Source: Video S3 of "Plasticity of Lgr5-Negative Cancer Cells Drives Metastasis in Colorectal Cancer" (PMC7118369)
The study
The authors made tumour organoids from mice with intestinal Apc, Kras and Trp53 mutations, transplanted them into immunodeficient NSG mice, and compared the behaviour of cancer cells with and without the stem cell marker Lgr5.

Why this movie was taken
It is part of the live imaging of primary tumours. According to the methods, organoid cells were injected under the skin of the flank, and the exposed tumour was filmed by two-photon microscopy under anaesthesia. All tumour cells express Confetti-RFP (red); Lgr5-positive cells also express eGFP from the Lgr5 locus (green). The stroma is not labelled with either; collagen was recorded by second harmonic generation. Single panel; dashed lines mark cells the authors followed. Images were taken every hour; the printed clock runs from 0 to 4 h, and frames are repeated in the file. Scale bar 50 µm.

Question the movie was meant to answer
What do Lgr5-positive tumour cells do over a few hours in a living tumour, and how do they behave relative to their neighbours and the surrounding stroma?

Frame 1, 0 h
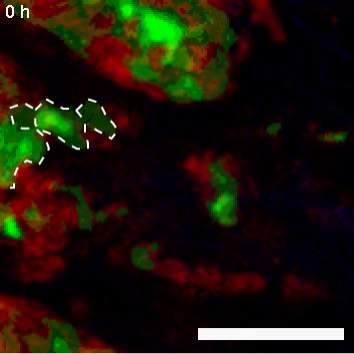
The tumour is a mosaic of cancer cells that all carry the same Apc, Kras and Trp53 mutations and yet differ in state. Confetti-RFP marks the whole cancer lineage, while eGFP from the Lgr5 locus reports cells in a stem-like state. Lgr5 is a Wnt target gene and a receptor for R-spondins. Apc loss keeps Wnt signalling high, but here eGFP ranges from strong to undetectable among neighbours, so other cues probably also set Lgr5 expression.

Cancer cells form large, smooth-edged epithelial masses, in which Lgr5-positive and Lgr5-negative cells sit side by side. Between the masses lies unlabelled stroma, where second harmonic signal from collagen is only faint. Small groups and strands of both cell types lie within it; some may join larger masses outside this optical plane.

The outlined Lgr5-positive cells extend from the edge of one mass into the stroma in a short file. The middle cell is elongated, about 15–20 µm long, and the dimmer outermost cell tapers away from the mass, with RFP-labelled cells next to it. This arrangement resembles a collective invasion strand, but a static bud would look similar. The hourly images will test whether these cells advance, detach, retract or stay put, and whether Lgr5-negative neighbours accompany them.

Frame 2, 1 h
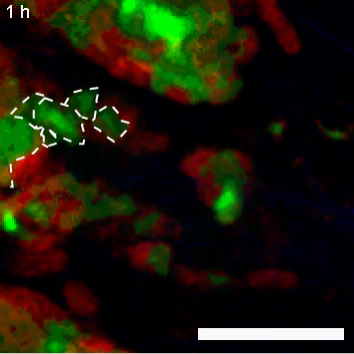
The Lgr5-positive file keeps its contact with the tumour mass while its tip extends about 4–5 µm farther into the stroma. The elongated middle cell barely moves, so the front has advanced without the whole file sliding forward. Two outlined eGFP cells now lie beyond it where there was one; the extra cell may have moved up between its neighbours, entered the focal plane or, less likely, come from a division.

RFP-labelled cells without visible eGFP lie around and ahead of the tip, and one now appears as an elongated body beyond it. Lgr5-positive cells are therefore not clearly the only leaders. An RFP-only finger near the upper mass also extends about 6 µm, though it thickens as if rising into the plane. Of the two strands below, the nearer shows eGFP about 10 µm farther out. In the lower one an eGFP cell lies about 6 µm farther out, but the outermost RFP signal recedes about 8 µm, so its cells have rearranged or left the plane. Small isolated stromal cells shift little, which argues against simple sideways drift. However, new cells appear elsewhere and the large masses change profile, so a focus shift may contribute. Collective invasion gains support over a static bud.

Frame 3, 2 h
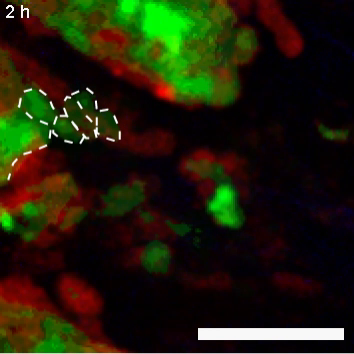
The Lgr5-positive file becomes more compact instead of continuing outward: its outlined tip lies about 3 µm nearer the mass, undoing most of the previous hour's advance. The cells stay together, but they now look shorter and more crowded. The bright elongated middle cell no longer has a clear match; it may have shortened, moved back or left the focal plane. The extra outline therefore does not establish a division. Protrusion and retraction of a cohesive group could explain this, so steady collective invasion by this file loses support.

RFP-only cells ahead do not retreat with it: the nearest elongated one reaches roughly 2 µm farther. In the nearer strand below, an eGFP patch lies about 3–4 µm farther out and now appears separate from the mass. In the lower strand the RFP-labelled end cell lies about 8 µm farther out if it is the same cell, while the eGFP cell behind it stays within about 1 µm. Motility is thus probably not restricted to either state, and cells of one strand do not all move together.

An isolated eGFP cell vanishes while another barely shifts, so focus change probably contributes more than drift.

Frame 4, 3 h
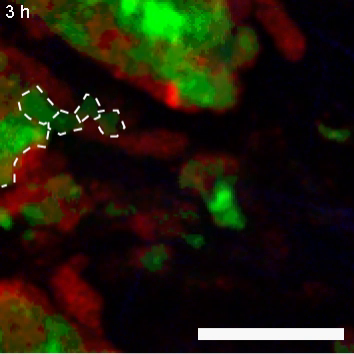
The Lgr5-positive file loosens into a thinner chain that still touches the mass. Its base stays put while the outlined tip lies about 2 µm farther out, regaining only part of the lost ground, so this change alone is weak evidence of advance. One fewer cell is outlined than at 2 h; it may have moved out of the focal plane or lost detectable eGFP. The cells probably rearrange while staying attached.

The clearer advance is in the RFP-only body ahead, whose far end lies 4–5 µm farther out, its second consecutive outward shift. RFP-only signal now runs back from it beneath the outlined cells, so they probably share one strand. If this body is truly Lgr5-negative, both states move together with an Lgr5-negative cell in front, but weak eGFP falls below what the display shows, so its state is not certain.

Elsewhere, a small eGFP cell lies about 6–7 µm farther out if it is the same one, while the bright stromal group and an isolated eGFP cell hardly move. That argues against drift, but a larger eGFP cell nearby has mostly disappeared, so focal change remains likely.

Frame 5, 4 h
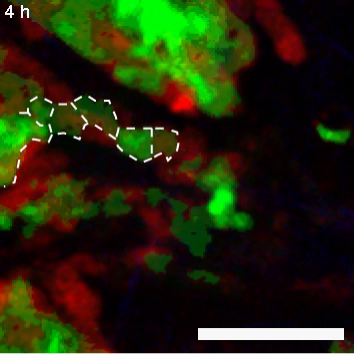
The Lgr5-positive chain is now outlined much farther into the stroma while its base stays joined to the mass. The outlined tip lies about 18 µm farther out, far more than any earlier hourly change, and one more cell is outlined. If cell order is preserved, the former end cell advanced about 10 µm, while the cells nearer the mass hardly moved. Collective invasion with stretching and rearrangement would explain this.

However, the two outermost outlined cells occupy the stretch that showed only RFP at 3 h, and the first of them is more than twice as bright in eGFP as the former end cell. Detection also changed: an isolated eGFP cell that has not moved appears nearly twice as bright, and visible eGFP covers about 28% of the field instead of 20%, with patches appearing in other strands. A shifted focal plane or a brighter display probably contributes, so the jump cannot be read simply as 18 µm of migration in an hour. Lgr5-positive cells may have moved along the strand, or may already have been there undetected.

RFP-only signal still lies ahead, about 6–7 µm farther out, and nearly bridges the gap to the bright stromal group, which stays almost still. Both states thus probably take part, without a clear Lgr5-defined leader.

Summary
This tumour mixes Lgr5-positive cells (eGFP and RFP) and Lgr5-negative cells (RFP only) that share the same cancer mutations. Both states occupy cohesive epithelial masses and the strands entering the stroma. Wnt signalling should be high in all of them after Apc loss, so local cues, epigenetic state or other differences probably help set Lgr5.

At 0 h, an Lgr5-positive file projects from one mass. Its tip advances 4–5 µm by 1 h, falls back about 3 µm at 2 h as the file becomes compact, and regains about 2 µm at 3 h as the chain thins. By 4 h it is outlined about 18 µm farther out, roughly 22 µm beyond its start, while the base stays attached. This fits fluctuating collective invasion, probably through protrusion, rearrangement and stretching. Most of the gain comes in the last interval, when a motionless eGFP cell elsewhere also nearly doubles in brightness, so better detection or a changed focal plane probably accounts for part of it. RFP-only signal accompanies or precedes the tip throughout.

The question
The movie answers partly. Lgr5-positive cells probably move outward as an attached, changing group: the tip advances at 1 h, retreats at 2 h, partly recovers at 3 h and is found much farther out at 4 h. No outlined cell is seen to detach. RFP-only neighbours lie around or ahead of them, most clearly at 1–4 h, so the movie shows neither a clear Lgr5-positive leader nor motility restricted to one state. Weak eGFP, which drops out of the display, or cells outside the plane could hide some Lgr5-positive cells. In companion films that overlap this tissue, the authors outline both eGFP-positive and RFP-only cells well away from the masses, consistent with either state leaving. Hourly sampling leaves identities uncertain, and faint collagen signal prevents firm conclusions about matrix guidance. One region cannot compare the two states' speeds or escape rates; in patient-derived organoids, LGR5-positive cells move more slowly, singly and in clusters (PMC11026456).

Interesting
1. A finger-like RFP-only strand near the upper mass extends about 6 µm by 1 h, then slows. It also thickens, so part of the change may be a rise into the plane. Lgr5-negative cells may invade without Lgr5-positive partners. Fairly low confidence in the distance, less in its cause; track it in three-dimensional stacks and deplete Lgr5-positive cells.

2. The brightest eGFP patches sit within the upper mass, while most of the invading file is dimmer. Stromal contact or movement might lower Lgr5, or dim cells might invade preferentially. The bright cell near the tip at 4 h argues against a simple decline along the file. Low confidence, because depth and display affect brightness; measure eGFP/RFP ratios in volumes, check Lgr5 RNA and follow single cells.

3. The invading strand nearly meets the stationary stromal group at 4 h, where a rounded eGFP lobe becomes visible, though eGFP appears brighter in much of the field then. They may share a tissue track, or be parts of one branching structure. Low confidence; image full volumes at shorter intervals, with collagen and vessels better resolved, then reconstruct the cleared tissue.

